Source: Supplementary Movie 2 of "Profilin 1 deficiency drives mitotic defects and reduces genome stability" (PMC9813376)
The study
The authors use CRISPR/Cas9 to knock out PFN1, the gene for the small actin-binding protein Profilin 1, in human RPE1 cells (hTERT-immortalised, non-transformed retinal pigment epithelial cells), and examine what this does to cell division.

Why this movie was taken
It shows heterozygous knock-out (PFN1+/-) cells; companion movies show wild-type and homozygous knock-out cells. Cells were synchronised with thymidine (G1/S, early S phase) and released into normal medium; recording began about 2 h after release. Single panel, label-free widefield phase contrast in grey, 20x objective, so there are no fluorescent markers. Z-stacks (10 planes, 3 µm apart) were taken every 2 min. The printed clock runs from 0 to about 12 h 36 min, although the legend gives a 17 h recording; playback is stated as 10 frames per second, and each image appears to be repeated about three times in the file. Scale bar 50 µm.

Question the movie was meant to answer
After release, how do the shape and behaviour of these cells change over time, and do they divide, when and how?

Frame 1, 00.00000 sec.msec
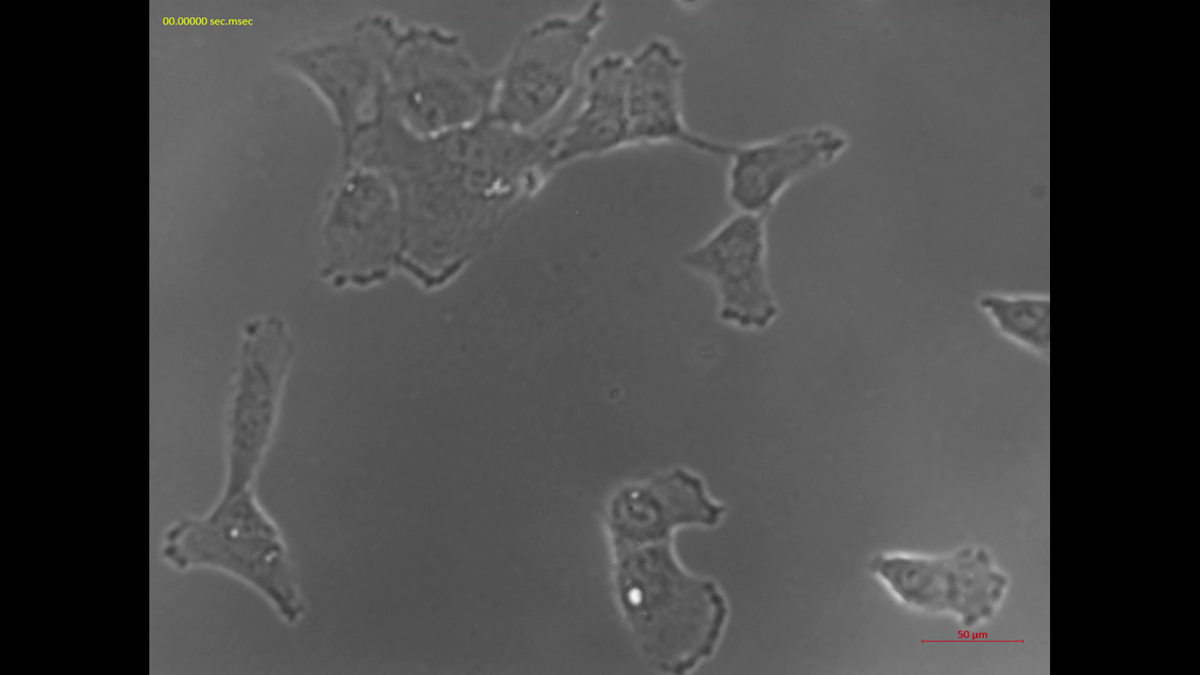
These RPE1 cells are adherent epithelial cells that crawl on the dish and divide by remodelling one shared actin system. Profilin 1 binds actin monomers, promotes their recharging with ATP and feeds them to formins and Ena/VASP proteins, which elongate filaments. In other cells, that supply supports protrusion at the leading edge, stiffening of the cortex as a cell rounds for mitosis, and the formin-built contractile ring that splits it. Here one PFN1 copy is lost, so the dose is probably reduced but not zero, and the movie asks whether that is enough for cells to round, cleave and separate.

About 2 h after thymidine release the cells should be in S phase, and all those in view look like interphase cells: flat, spread and attached, with none rounded up. Actin-driven protrusion is evidently still possible, since many cells have thick, phase-dark, scalloped edges typical of ruffling lamellipodia, and several are polarised with narrow tails. Some touch in a loose cluster, others sit in pairs or alone. The very large cell in the cluster seems to contain several rounded nuclear outlines beside bright granules, so it may already be multinucleate from an earlier failed division, though without a DNA marker overlapping neighbours or a lobed nucleus remain possible.

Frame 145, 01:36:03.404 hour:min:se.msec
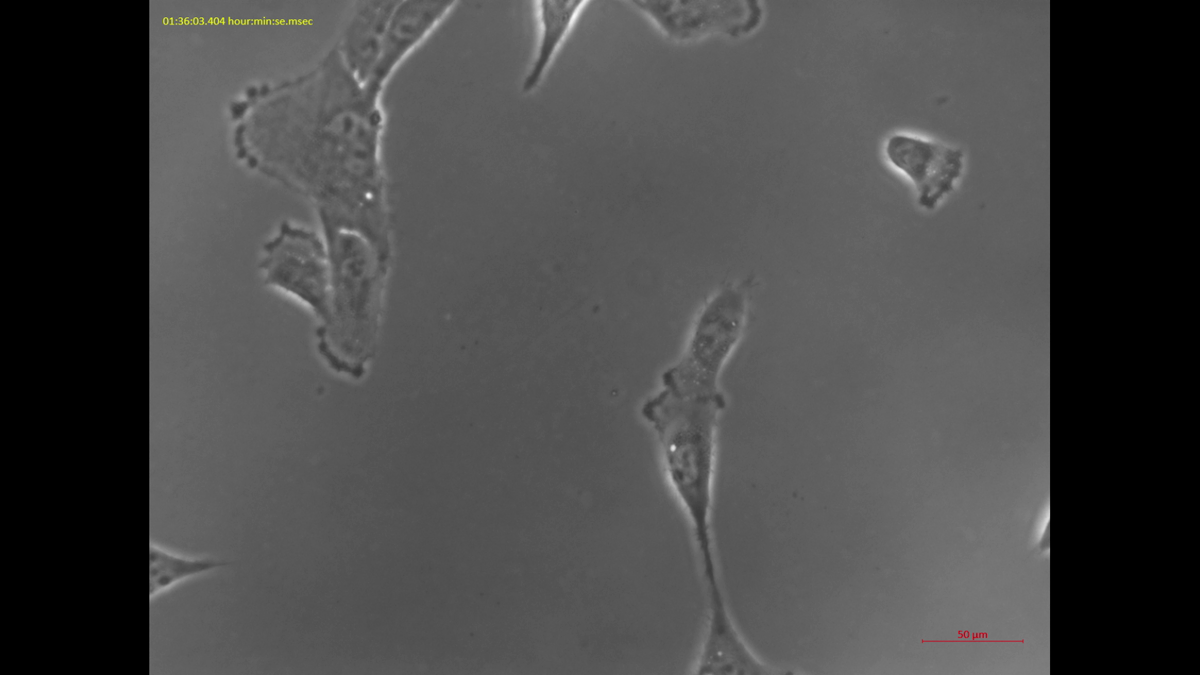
These PFN1+/- cells spend the interval crawling and show no division, as expected about 3.6 h after release, when most should still be in S phase. Their protrusion and adhesion turnover evidently work: ruffling fronts advance, and several cells travel tens of micrometres. Neighbours that pull apart draw out thin tails. Two pairs lose their link between about 32 and 64 min, and the freed rear ends then retract, probably through myosin contraction and adhesion release. One freed cell contracts into a compact, bright form at 1:20 but is spread again against the cluster by 1:36. It keeps a ruffled rim throughout, so this is a retraction during migration rather than mitotic rounding.

The giant cell repolarises, building a new lamellipodium along its free flank while its old front withdraws. At least two nuclear outlines with nucleoli stay together as it moves, strengthening the case that it is multinucleate, though how it became so predates the movie.

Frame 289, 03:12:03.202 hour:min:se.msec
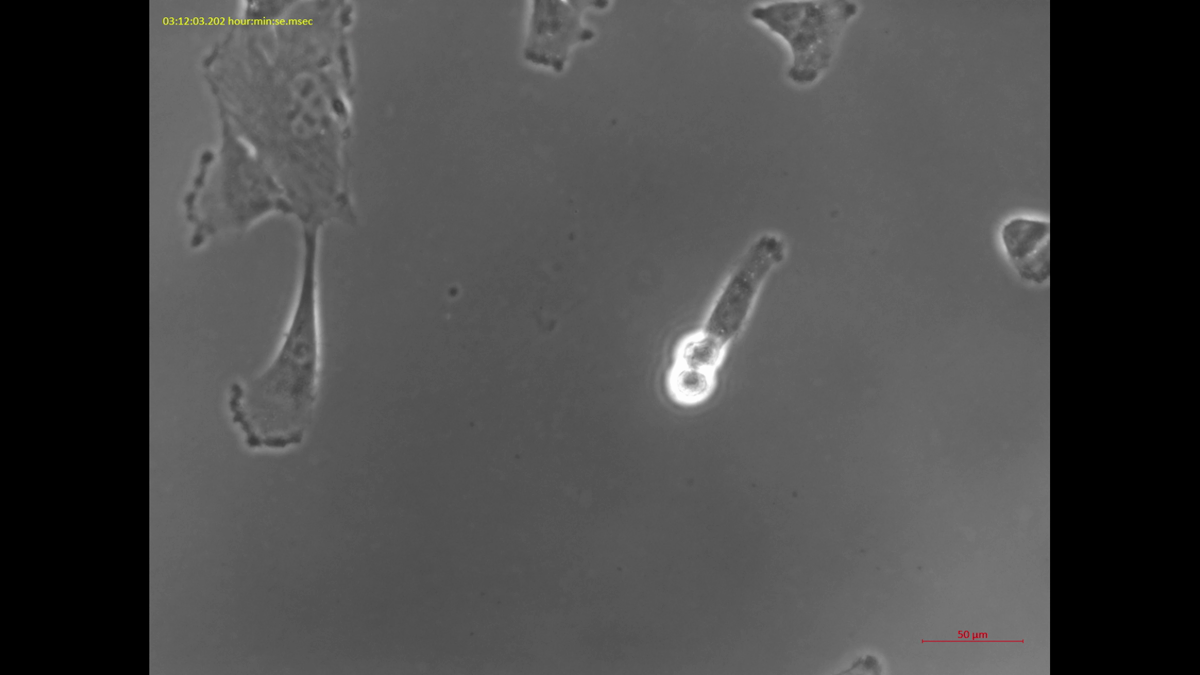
A PFN1+/- cell now enters mitosis and furrows, the first clear division here. It first loses its tail link to a neighbour by 2:08 and retracts. At 2:40 it is still flat, with a visible nucleus and nucleoli. It pulls in and brightens from about 2:48, is a teardrop with a short basal remnant at 2:56, is nearly spherical by 3:04 and has split into two rounded lobes by 3:08. Rounding and furrowing thus fit within about 20 to 25 min, so the remaining Profilin 1 evidently supports adhesion loss, cortical stiffening and, probably, formin-driven ring assembly in this cell. Separation is not yet shown. Its attached partner stays in interphase. At about 5.1 h after release this division falls slightly before the main wave in the companion wild-type movie (about 6 to 8 h), so this cell was probably further through S phase or escaped the block.

In the cluster, a cell crawls away from the giant cell, drawing out a long tail. The giant cell keeps several clustered nuclear outlines, consistent with multinucleation or a lobed nucleus, and stays spread.

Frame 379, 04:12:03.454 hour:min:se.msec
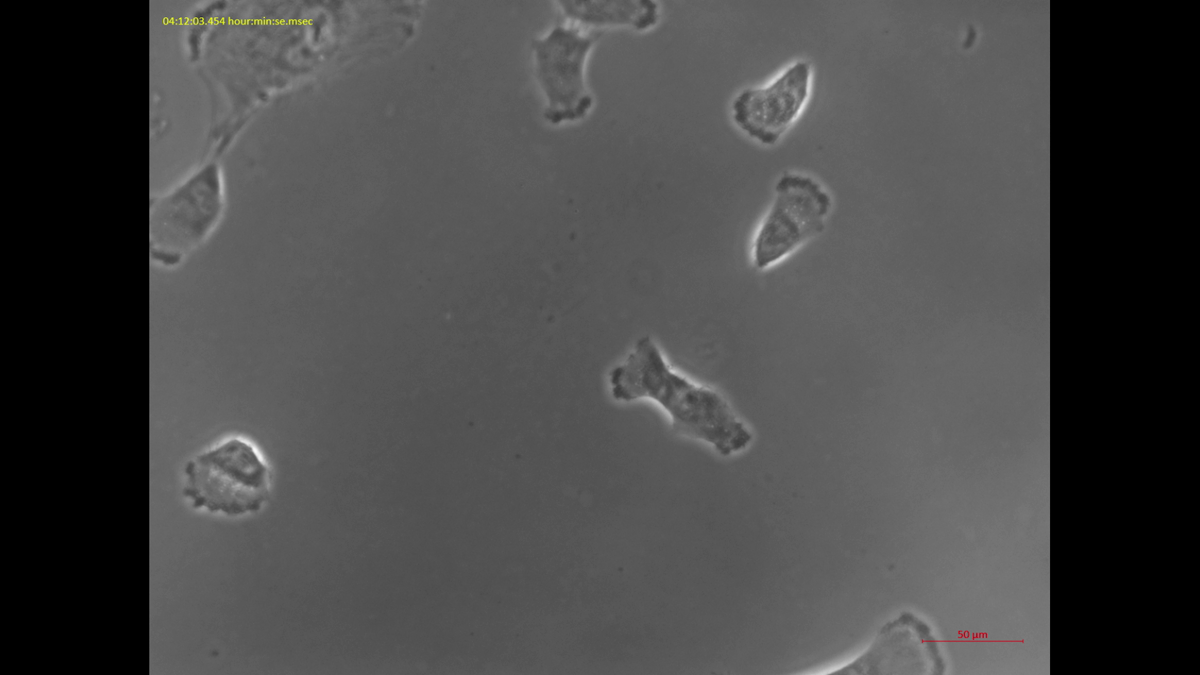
The divided PFN1+/- cell leaves mitosis and re-spreads, but abscission is not demonstrated. Its two bright lobes flatten within about 10 min, and by 3:32 they form one broad, ruffled mass with nuclear outlines, so cortical tension has probably fallen and adhesion resumed. A faint pale line between the two nuclear areas can be followed to about 3:28 and is then lost, so the furrow may be hidden by overlap or may have regressed. From 3:52 the mass grows two opposing ruffled fronts, and by 4:12 it is a dumbbell with a narrow waist. This best fits two daughters crawling apart while still joined, their traction stretching the connection; a regressed furrow leaving one binucleate cell with two fronts remains possible.

The interphase partner thins its link at 3:52 and is free by about 4:00, then retracts its rear as it migrates away. The cell leaving the giant cell likewise thins its tail to a thread, loses it by 3:42 and shortens into a fan with a ruffled front. Protrusion and rear retraction therefore still work. The giant cell moves away without rounding.

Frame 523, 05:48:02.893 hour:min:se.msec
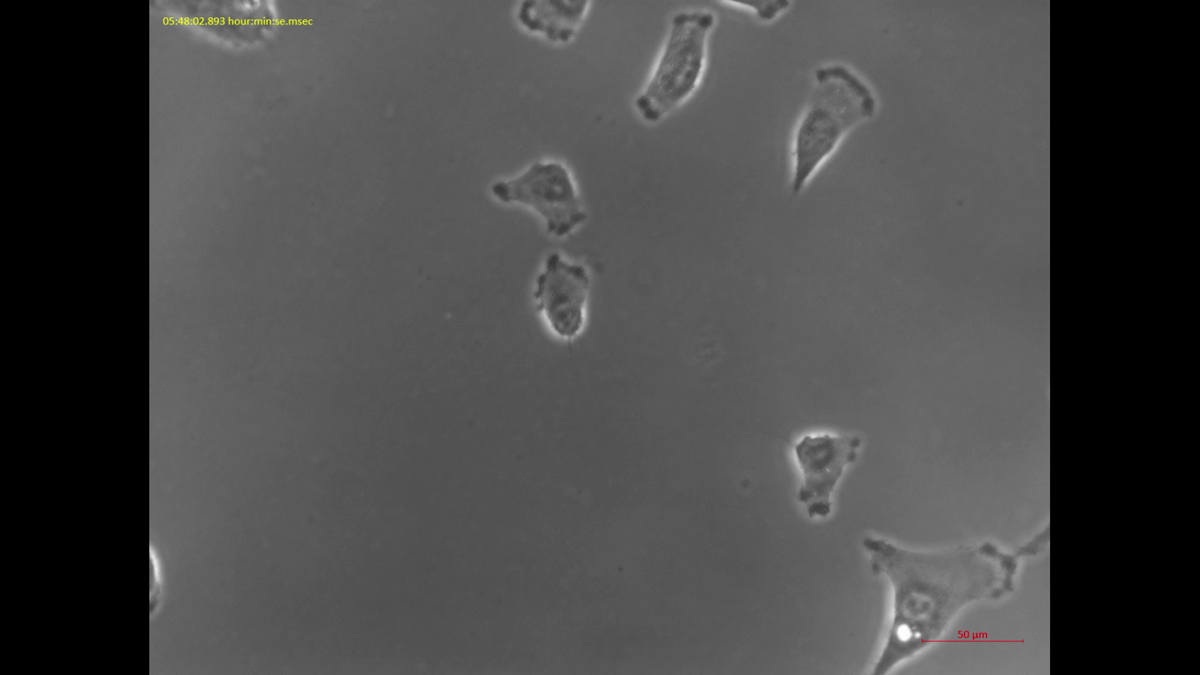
The two halves of the divided PFN1+/- cell now separate, completing the division about 1.8 h after the furrow appeared. Their opposing fronts pull the waist into two strands with a gap between them by 4:28, then a single long thread by about 4:36. The thread breaks between 4:52 and 4:56, leaving a short stub on each side that both bodies soon absorb, and each then moves independently with its own nuclear outline. Crawling traction clearly stretched the link, but whether ESCRT-mediated abscission or mechanical tearing made the final cut is not resolvable here. Nor is traction splitting a binucleate cell after furrow regression excluded: RPE1 cells are known to separate in this way, without a midbody, after failed cytokinesis (PMC9730121).

The freed ends recoil, and both daughters repolarise. One is compact by 5:16 to 5:32, but its ruffled rim argues against a new mitosis. Another cell contracts similarly and elongates again by 5:48. The upper pair also loses its link by 5:00. No second cell visibly divides, and the giant cell is leaving the field still undivided.

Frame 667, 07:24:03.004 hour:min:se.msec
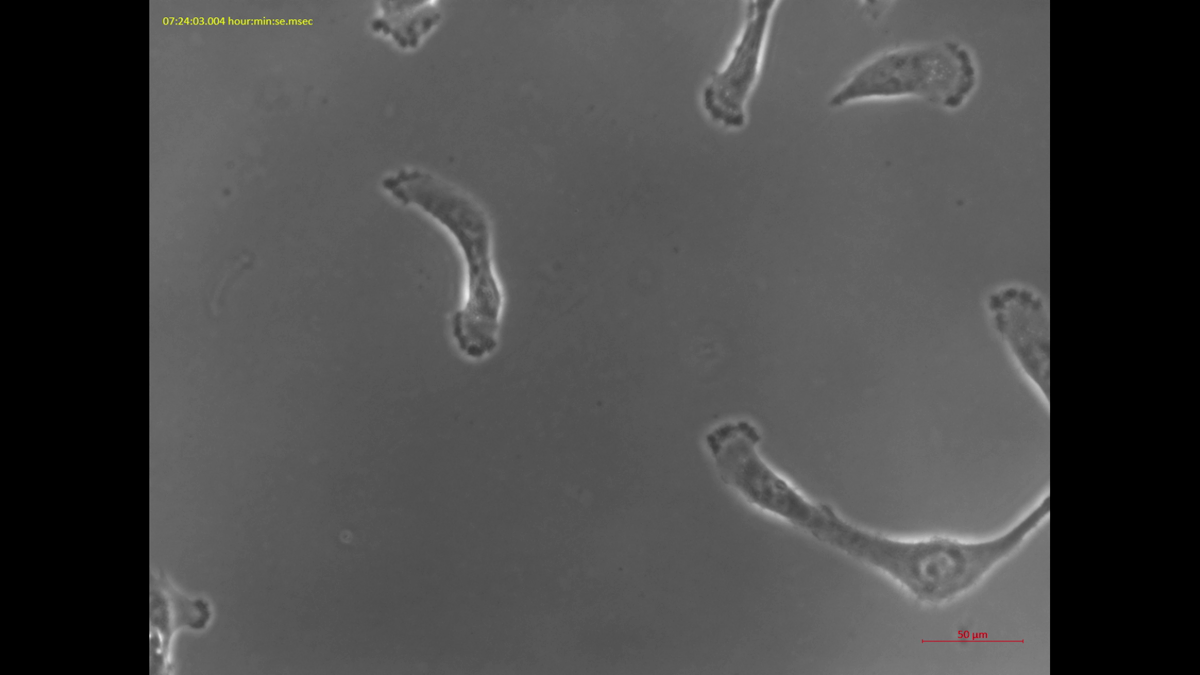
These PFN1+/- cells spend the interval migrating and making new contacts, with no visible mitotic rounding or furrowing by about 9.4 h after release. Most wild-type cells in the companion movie divide about 6 to 8 h after release, so these cells are probably still in S or G2 beyond the usual time, or cannot start rounding; phase contrast alone cannot say which. One daughter of the first division meets a migrant that had been released from the upper pair by about 6:00. By 6:36 their outlines have merged into one mass with three protrusions; one protrusion retracts after 7:08, leaving a curved body with ruffled fronts at opposite ends. Overlap or adhesion while each pulls its own way is likeliest, but fusion is not excluded because no boundary is resolved. A dumbbell can therefore arise from contact as well as division, so shape alone is weak evidence of cytokinesis.

The other daughter touches the large spread cell by 6:08, then extends a ruffled front away while its rear stays attached. Under probable tension from both sides, the large cell narrows into an arch around its nucleus. Protrusion thus outpaces release of these contacts. The giant cell has left the field undivided.

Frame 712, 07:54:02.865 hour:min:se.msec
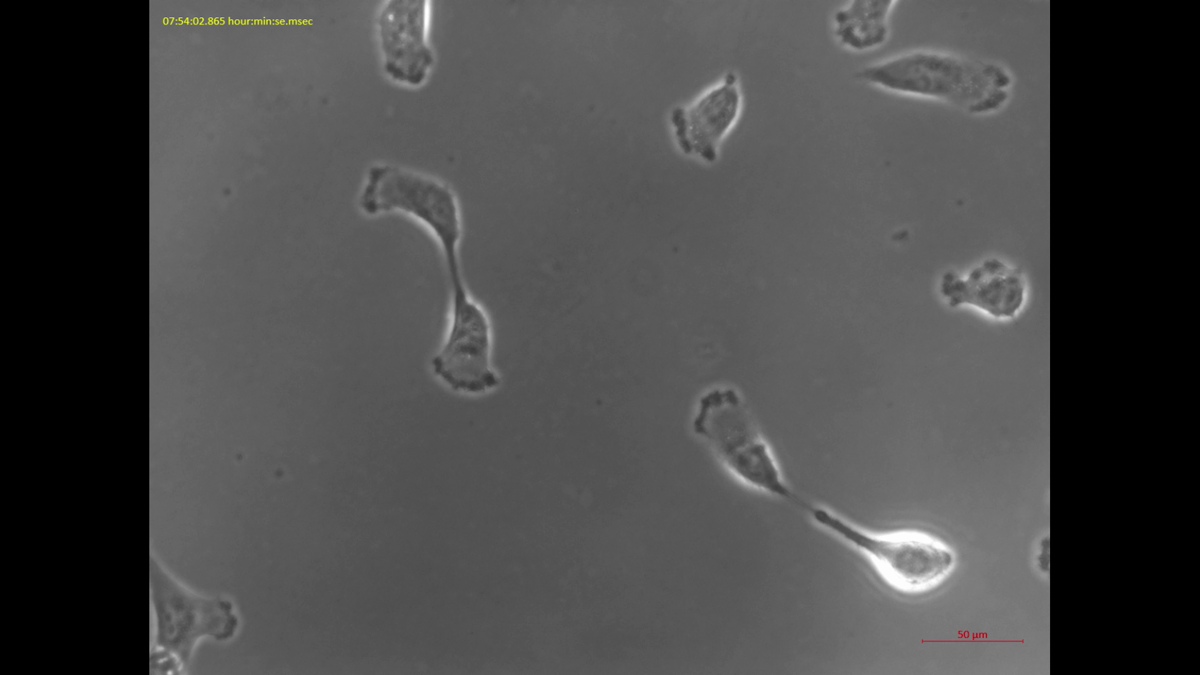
The large PFN1+/- cell has probably begun mitotic rounding, about 9.9 h after release. That is late beside the companion wild-type cells, most of which divide about 6 to 8 h after release, although one cell cannot establish a delay. Its far process lets go by 7:34 and shortens through 7:44, while the cell body stays flat with a clear nucleus. By 7:50 the body narrows and brightens at its edge, and by 7:54 it is thick and smooth with a strong halo and no ruffled rim, unlike the earlier migratory contractions. Adhesion loss and rising cortical tension fit this, but recoil after losing an anchor could contribute; an internal outline persists, so nuclear envelope breakdown is not established. Its small neighbour keeps crawling away, leaving only a faint strand between them.

The curved mass resolves into two bodies joined by a thin stalk. No rounding or furrow preceded this, so contacting cells pulling apart is likelier than cytokinesis, and fusion looks less likely. Another cell loses its tail by 7:50 and retracts; a further one becomes compact but remains ruffled, so it is probably still in interphase.

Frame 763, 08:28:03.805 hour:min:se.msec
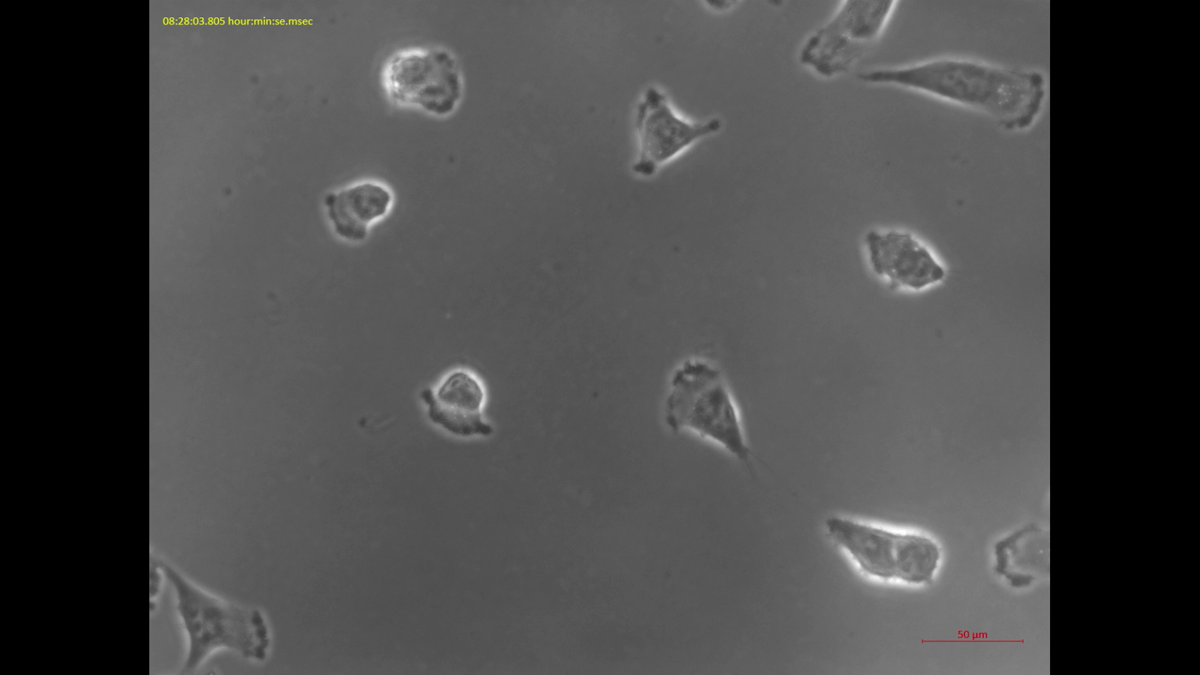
The large PFN1+/- cell completes mitotic rounding and furrows about 10.2 h after release, confirming the mitosis suspected in my last note. Its body is nearly spherical from about 8:00 to 8:10. At 8:08 to 8:10 a dark bar crosses its middle, probably the chromosomes aligned on a metaphase plate. At 8:12 the cell elongates and starts to pinch, and by 8:14 a deep constriction divides it into two similar lobes, each with its own dark mass, as expected when anaphase is followed by contraction of an actomyosin ring. Rounding to furrowing took about 25 min, comparable to the first division, so reduced Profilin 1 again does not prevent these steps. Part of its old process stays attached throughout. By 8:28 both halves flatten, the nearer one spreading along this anchor, as cortical tension probably falls. A boundary still separates them, so furrowing has not visibly regressed, but abscission is not shown.

The stalk between the two migrating bodies breaks between 8:00 and 8:04, and both ends recoil into ruffled fans, further weakening the fusion interpretation. Another cell loses its tail by 8:24 and contracts, with a strong halo; its ruffled edge suggests recoil, though an unsuccessful start to rounding is not excluded.

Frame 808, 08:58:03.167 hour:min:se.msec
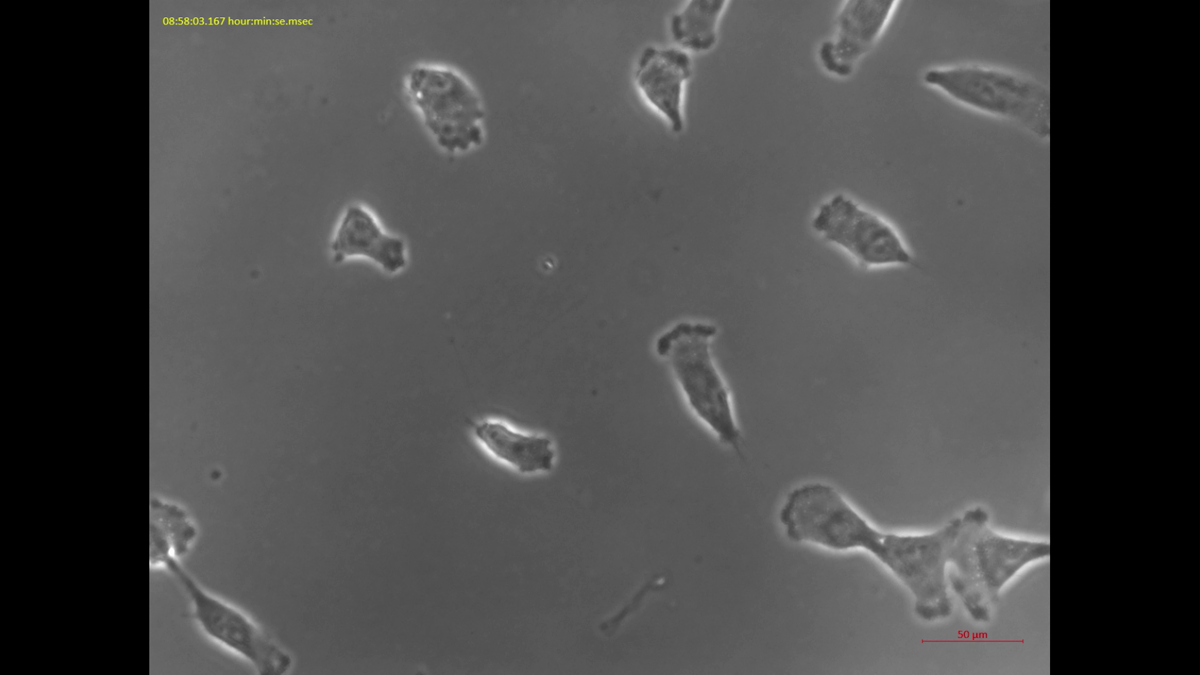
The second dividing PFN1+/- cell passes from furrowing into traction-assisted separation of its daughters, with abscission still pending about 46 min after the furrow. Both halves flatten by 8:34 and grow ruffled fronts at opposite ends, with the boundary between them still visible to 8:42. From 8:48 the junction narrows, and by 8:58 the two bodies are joined by a short waist. Because the boundary persisted during spreading, true daughters pulling on a bridge are a stronger reading here than in the first division. A tiny bright spot at the waist could be a midbody, but this needs a marker. One daughter's front meets a neighbour by 8:54, giving it another possible anchor.

The triangular cell loses its side process by 8:38 and recoils into a compact, bright body, then re-spreads with a tail by 8:48. Another small cell extends two opposing protrusions, then withdraws one by 8:42. Neither furrows, so both fit migratory retraction rather than mitosis.

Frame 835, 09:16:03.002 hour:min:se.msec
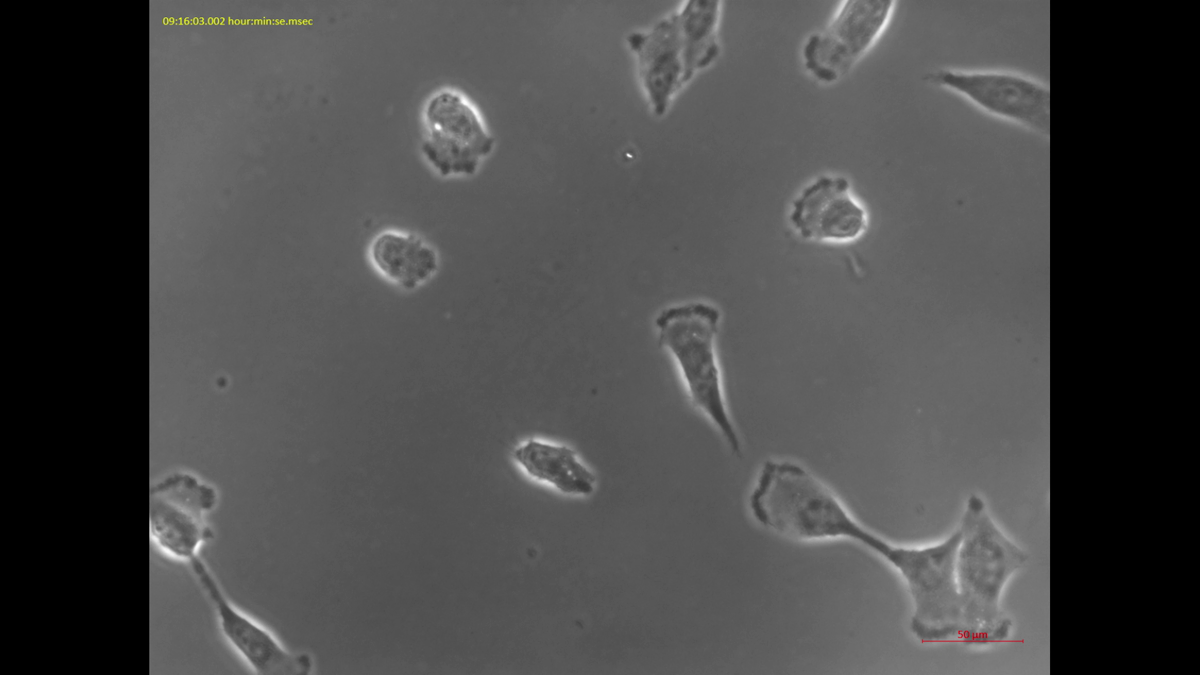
The daughters of the second PFN1+/- division keep crawling apart, stretching their connection without completing separation about 1 h after furrowing. The free daughter advances behind a ruffled lamellipodium, and the short waist lengthens steadily into a narrow bridge of roughly 25 to 30 µm by 9:16. Its sister stays broad and apparently anchored beside a neighbour, so traction from one side may do most of the pulling. The possible midbody spot is no longer evident, so that reading gains no support. The neighbour releases its long far process by 9:10 and shortens against the sister, but keeps a clear nucleus and a flat body, so it is not visibly in mitosis.

Elsewhere, a polarised cell loses its tail by 9:00 and becomes a fan with a thick rear, and a small neighbouring migrant withdraws a protrusion and becomes compact by 9:10. Both keep ruffled margins, favouring rear retraction over mitotic rounding. The pair at the field edge also stretches its link but stays joined.

